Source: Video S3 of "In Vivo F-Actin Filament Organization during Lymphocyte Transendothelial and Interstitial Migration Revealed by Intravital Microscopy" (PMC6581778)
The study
The authors use confocal intravital microscopy of the inguinal lymph node in living mice to film naive lymphocytes and their F-actin at high endothelial venules (HEVs), the vessels through which lymphocytes enter the node from blood.

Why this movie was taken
It is part of the basic description of how lymphocytes cross the HEV wall at steady state, without inflammation or drug. The mouse is a bone marrow chimera in which host leukocytes, mostly lymphocytes here, express LifeAct-GFP (green, labels F-actin). Endothelial cells and their junctions are labelled by intravenous Alexa Fluor 555 anti-PECAM-1 antibody (magenta), with fainter label on cell bodies. The view is from the luminal side of the HEV. Left panel: both channels; right panel: PECAM-1 alone, same field. Images were captured once per 60 s for about 7 min; the file holds more frames than that, so some may be interpolated. Clock printed (h:min:s). Scale bar 5 µm.

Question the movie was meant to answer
Where, relative to endothelial cell junctions, does a lymphocote interact with and cross the HEV wall, and does the PECAM-1 pattern change over time?

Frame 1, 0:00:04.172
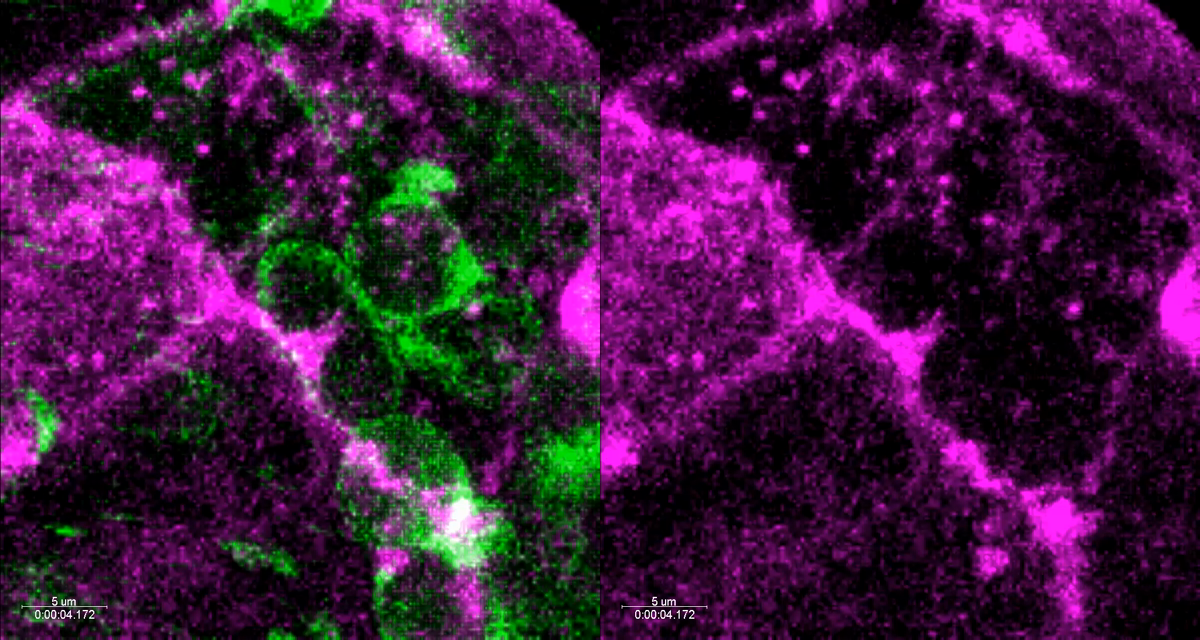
High endothelial venules are the doorways by which naive lymphocytes leave blood and enter the lymph node. From other work, lymphocytes roll on L-selectin ligands, arrest through chemokine-activated LFA-1, crawl over the plump endothelial cells, then squeeze across, either between cells or through a cell body. PECAM-1, a homophilic adhesion molecule, concentrates where endothelial cells meet, so the antibody maps the borders; LifeAct reports F-actin in the leukocytes. The experiment asks where crossing occurs relative to those borders, and whether PECAM-1 rearranges.

Here the endothelial cells form a continuous mosaic: PECAM-1 draws strong borders, thickened at several points, around dimmer cell bodies. Several lymphocytes cluster along one long junction. Two show rounded outlines about 5–7 µm across, with F-actin in a cortical shell around a dark interior probably filled mostly by nucleus. The larger has dense F-actin caps at two places on its rim, suggesting local protrusion or contraction, though one frame cannot give its direction. A short PECAM-1 spur leaves the junction between the smaller ring and a fainter rounded profile, perhaps endothelial membrane moulded around them. Farther along, F-actin overlaps a bright junctional patch, a candidate contact site. Whether any cell is above, within or beneath the wall remains unresolved.

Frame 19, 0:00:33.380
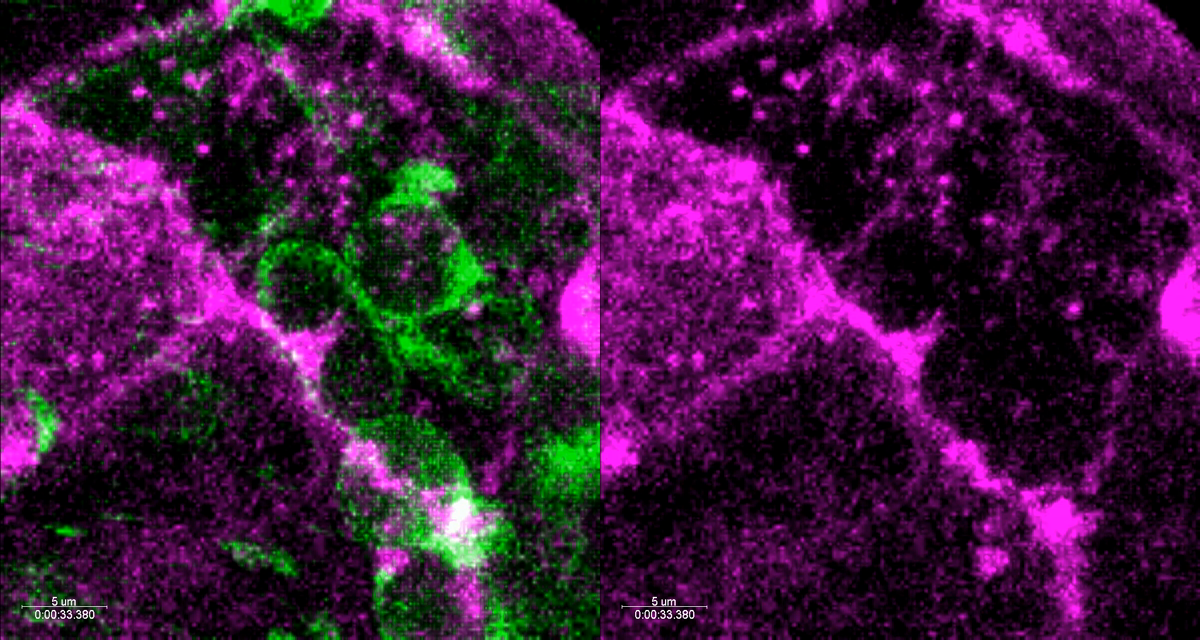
The lymphocytes and endothelial borders show no resolvable change over these 29 seconds: the F-actin caps on the larger cell, the smaller cell's cortical shell, the PECAM-1 spur and the F-actin-rich contact at the bright junctional patch all persist. This cannot be read as arrest or as a stable junction, because even the fine signal grain matches, so one capture is being held on screen while the clock runs on.

In other HEV studies, lymphocytes crawl several micrometres per minute and actin turns over in seconds, so protrusions could form and retract between captures unseen. The next real capture will be the first test of whether the caps mark a leading edge or a contracting rear, and whether the junction deforms as the cells move.

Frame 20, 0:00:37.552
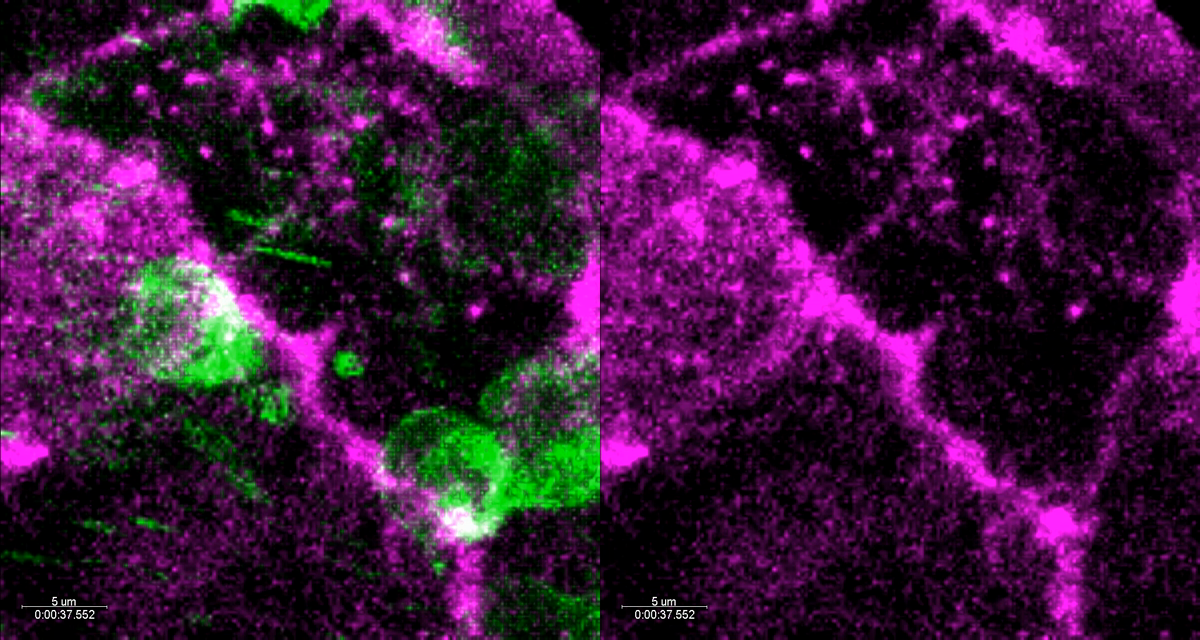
Lymphocytes have turned over rapidly on the HEV wall, while the endothelial junction stayed put. The clock advances only 4 s, but this is a new capture following one held for about 33 s, so roughly half a minute of crawling separates them. The two ring-shaped cells have left this view by crawling, detaching or moving deeper; their direction cannot be traced. Another lymphocyte, about 8 µm wide, now abuts the junction on the far side of the spur from the bright three-way corner, with dense F-actin on its junction-facing side. The spur persists without those neighbours, weakening my idea that they moulded it.

At the bright three-way corner, F-actin still overlaps PECAM-1 beneath a rounded lymphocyte, probably the same one, making this the best candidate crossing site. The PECAM-1 border remains continuous there, but is slimmer and has lost a nearby patch, through either remodelling or a change in depth. No gap or completed crossing is visible. Two F-actin rings, about 2 µm wide, flank the junction; they could be protrusions in cross-section, cell fragments or platelets.

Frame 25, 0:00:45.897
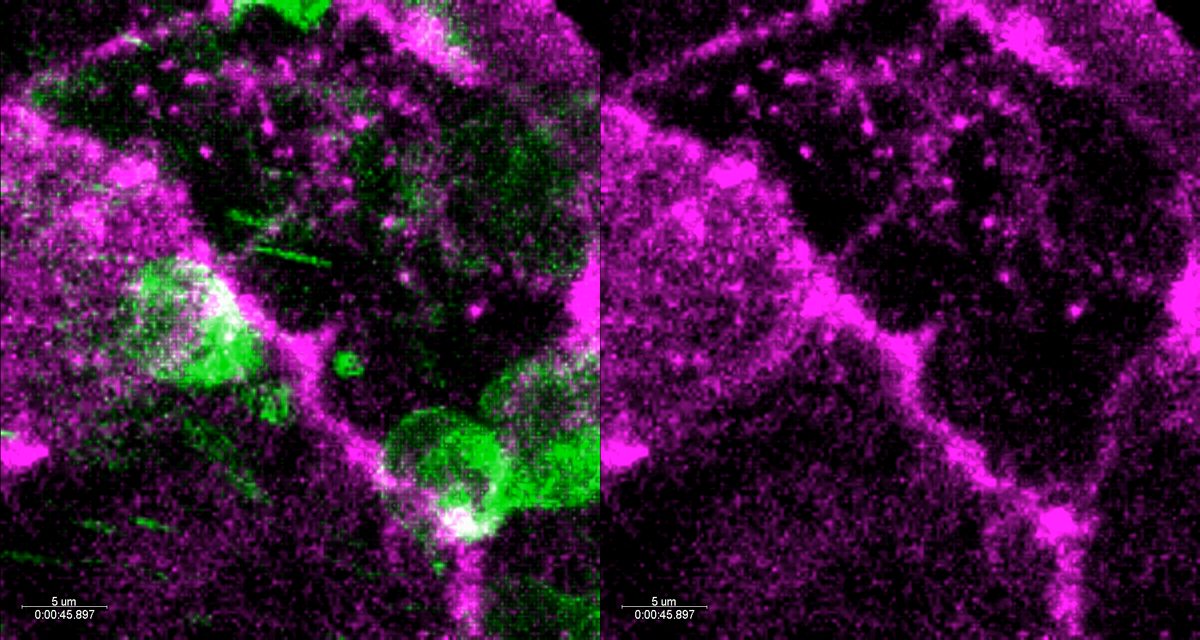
The lymphocytes and the HEV wall show no resolvable change over these 8 seconds: the same cells, F-actin caps and PECAM-1 borders persist, down to the signal grain, so this is almost certainly the same capture. It gives no evidence that the cells have stopped or that crossing has stalled. The thin F-actin-reporter streaks also persist unchanged; if they are blood cells swept past during scanning, as I suspect, they could not have stayed in place for 8 seconds.

The held view does refine one earlier reading. The lymphocyte beyond the spur does more than abut the long junction: it overlies a corner where a fainter PECAM-1 band branches off between a brightly labelled endothelial cell and a dimmer one. Both junction-associated lymphocytes therefore lie near probable three-cell corners. In cultured brain endothelium, T cells often cross at such corners (PMC8121105), but two cells and no visible opening cannot establish that preference here.

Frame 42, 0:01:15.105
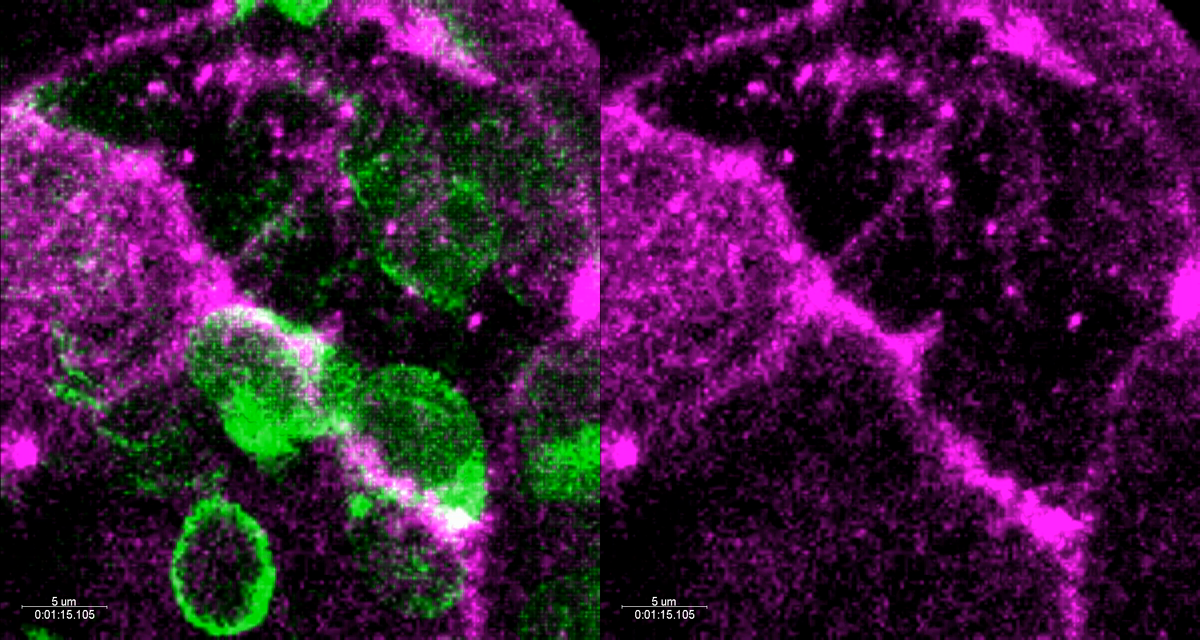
Lymphocytes are still moving along the HEV wall while the endothelial mosaic holds its shape. If the lymphocyte beyond the spur is the same cell, it has crawled roughly 5 µm along the junction to the spur in about 38 s, a brisk pace. Its densest F-actin is no longer on the junction-facing side but on the opposite flank, and a thinner F-actin-rich part reaches over the border, so it now straddles two endothelial cells. This suggests rapid actin remodelling during crawling or probing. PECAM-1 is weaker just beyond the spur than in the last capture, but no gap is resolved.

At the bright three-way corner, the lymphocyte body lies mostly over one endothelial cell, with F-actin now concentrated in a pole at the PECAM-1-rich corner. That could be an invading protrusion or a tethered rear; the persistent contact keeps the corner a candidate crossing site, without proving entry. A fainter F-actin profile across the border may be another cell at a different depth. A new ring-shaped lymphocyte lies away from the bright borders, so not every cell here is at a junction.

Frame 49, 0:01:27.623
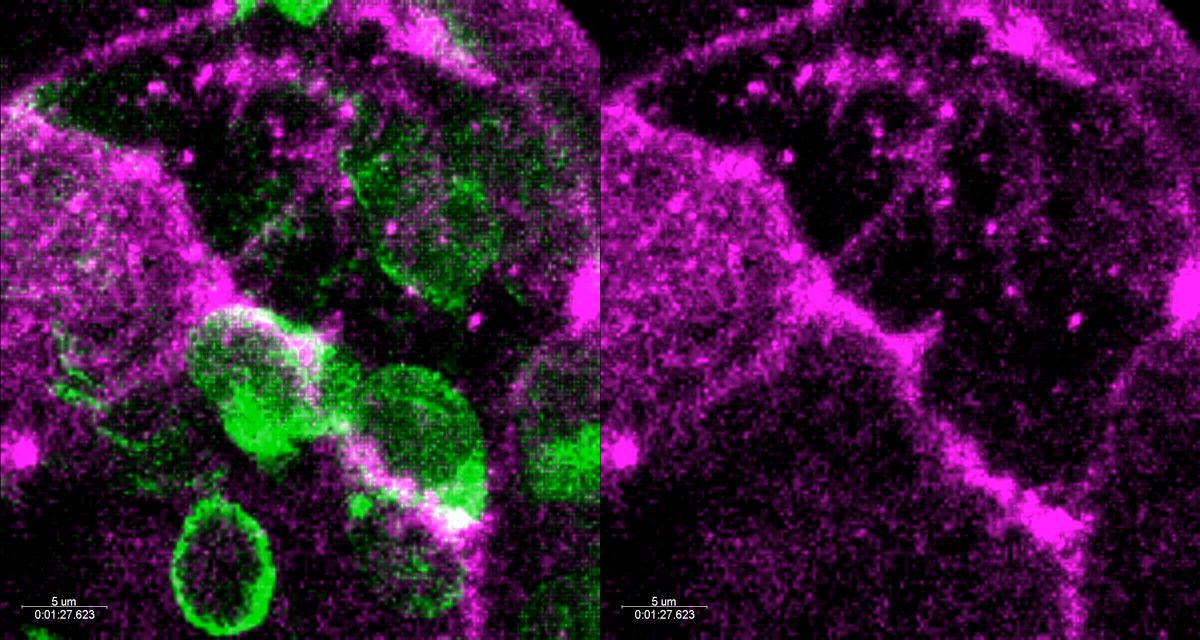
The lymphocytes and the HEV wall show no resolvable change over these 12.5 seconds. Cell outlines, F-actin-rich poles and PECAM-1 borders match down to the signal grain, so this is almost certainly one held capture and says nothing about pausing or stable adhesion.

The held view does refine the lymphocyte at the spur. Its densest F-actin lies away from the border, but its junction-facing rim also carries F-actin that overlaps PECAM-1 along the curved border, so my earlier note overstated the shift away from the junction. The cell probably keeps a thin cortical contact there while a denser actin network drives protrusion or contraction on the opposite flank. The weaker PECAM-1 stretch beyond the spur lies where F-actin bridges toward the neighbouring lymphocyte. Local thinning of the junction by a probing cell could explain this, but so could a border tilting in depth. PECAM-1 remains traceable there, so no opening or crossing is shown.

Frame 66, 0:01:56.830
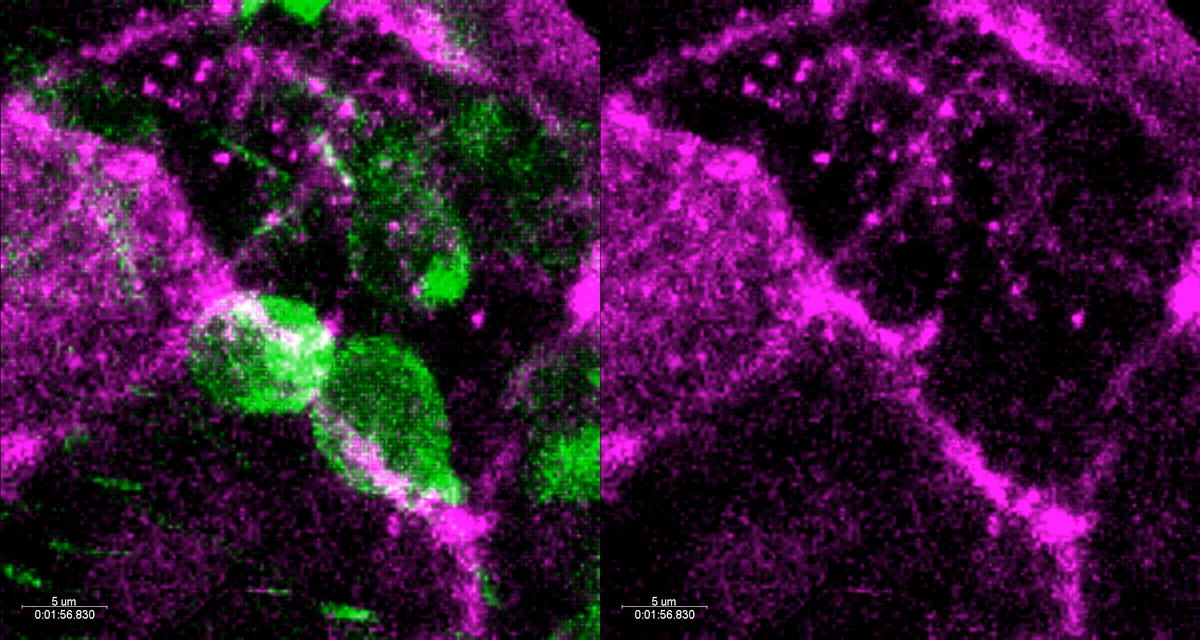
The two lymphocytes at the junction are still probing and crawling on a stable endothelial border, and neither has clearly crossed. The cell at the bright three-way corner has shifted about 2–3 µm back along the junction. It is now pear-shaped and straddles the border, with PECAM-1 running across its outline. Its F-actin-rich pole has narrowed and drawn off the brightest PECAM-1 patch, so I now favour a tethered, contracting rear over the invading protrusion I had considered, which weakens the corner as an entry site.

The lymphocyte at the spur has rounded up, and its densest F-actin has moved from the far flank to the side at the spur, overlapping PECAM-1. That suggests renewed actin assembly or contraction at the junction, though overlap seen from above cannot show penetration. PECAM-1 remains traceable under both cells but has thinned at the spur itself, so any opening is too small or too brief to see here. The ring-shaped lymphocyte away from the borders has gone, while the junctional pair remains. Short F-actin-reporter streaks nearby probably mark cells carried by flow.

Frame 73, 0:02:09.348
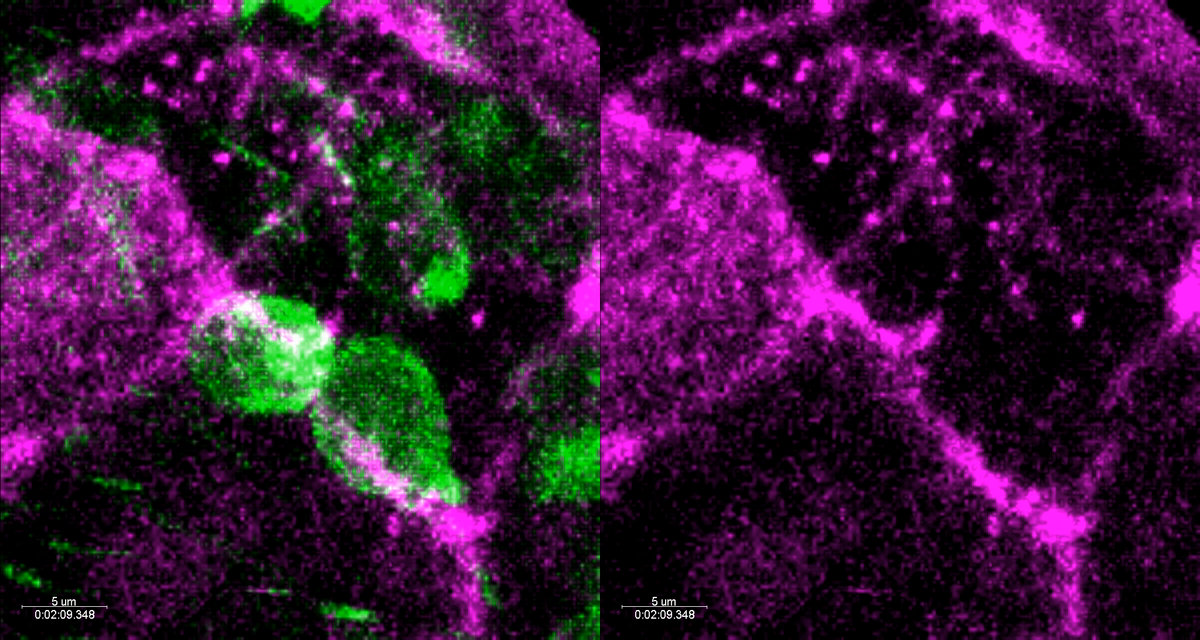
The lymphocytes and the HEV wall show no resolvable change over these 12.5 seconds. Cell outlines, F-actin-rich poles and PECAM-1 borders match down to the signal grain, so this is again one held capture and gives no evidence of stalled crossing or firm arrest.

The held view adds a third lymphocyte to the last note, dimmer and about 10 µm long, lying off the strong borders with dense F-actin at its end nearer the junctional pair. This polarity suggests a migrating cell, but the cap could be a protruding front or a contracting rear. Its dimmer body probably lies partly out of focus, above or below the wall. A faint, beaded PECAM-1 line runs beside it, so even this cell may be near a weakly labelled border. Along the main junction, PECAM-1 is traceable but thin between the spur and the pear-shaped cell, so "continuous" means only that no gap is resolved.

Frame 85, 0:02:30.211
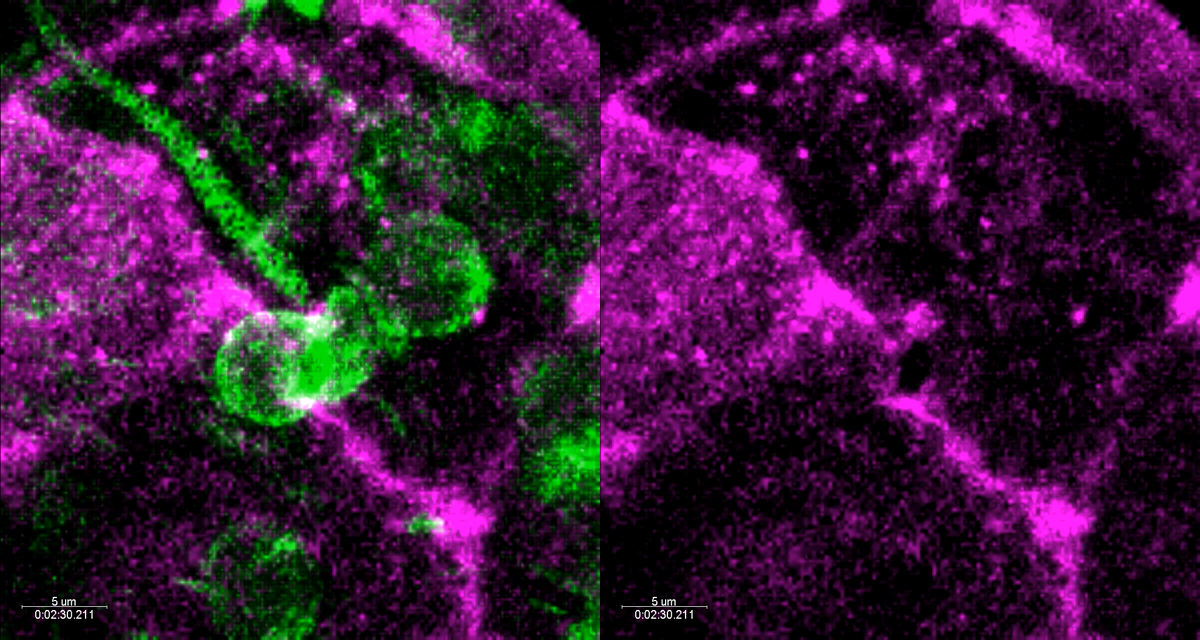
The endothelial junction has opened at the spur, and a lymphocyte probably now spans it: this is the first strong evidence of paracellular crossing. PECAM-1 is interrupted by a gap about 2 by 3 µm, bordered by bright PECAM-1 and filled by the densest F-actin. The rounded body of the lymphocyte that had been probing here lies on one side and a smaller F-actin-rich lobe on the other, as expected if actomyosin were squeezing the cell through a pore. The direction is unproven, and the lobe could instead belong to the pear-shaped neighbour, which is no longer recognizable at its former position.

The gap lies where PECAM-1 had thinned, favouring local junction remodelling over the tilt in depth I considered. The bright three-way corner stays closed, so the opening is along a border, away from that corner. The third lymphocyte is rounder, with F-actin along its far rim. A new F-actin-rich profile, over 20 µm long and 2 µm wide, ends near the gap; it may be a cell stretched by flow or confinement, but its link to crossing is unclear.

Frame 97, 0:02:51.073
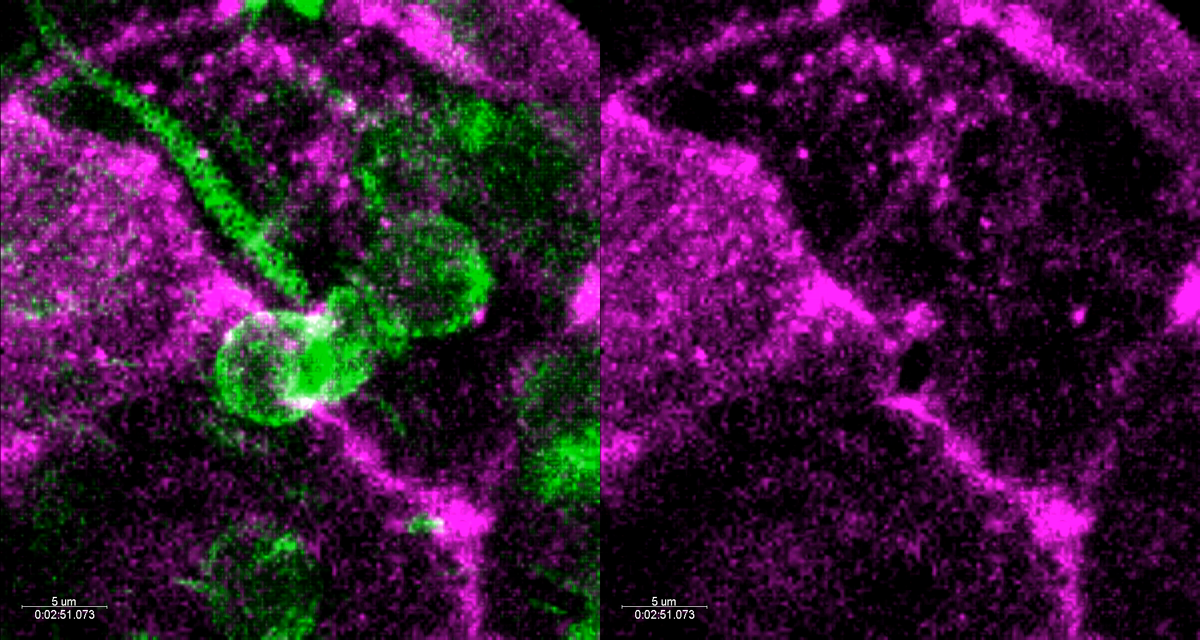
The lymphocytes and the HEV wall show no resolvable change over these 21 seconds. The F-actin-filled gap, the cell outlines and the PECAM-1 borders match down to the signal grain, so this is almost certainly one held capture. It cannot show how long the pore stays open, or whether the cell has paused in it.

The held view does strengthen the case for a real opening. The gap is darker than the endothelial cell bodies around it and lacks even their faint, speckled label. Endothelial membrane has therefore probably been pushed aside, rather than the junction merely losing PECAM-1. Bright PECAM-1 at both ends puts the gap on the border line, favouring paracellular passage, although a pore through one cell's edge just beside the junction could look similar. F-actin runs at nearly full strength from the rounded body through the gap into the smaller lobe, but drops by more than half between that lobe and the third lymphocyte. The lobe therefore more likely belongs to the cell in the gap, although two tightly pressed cells could still look continuous.

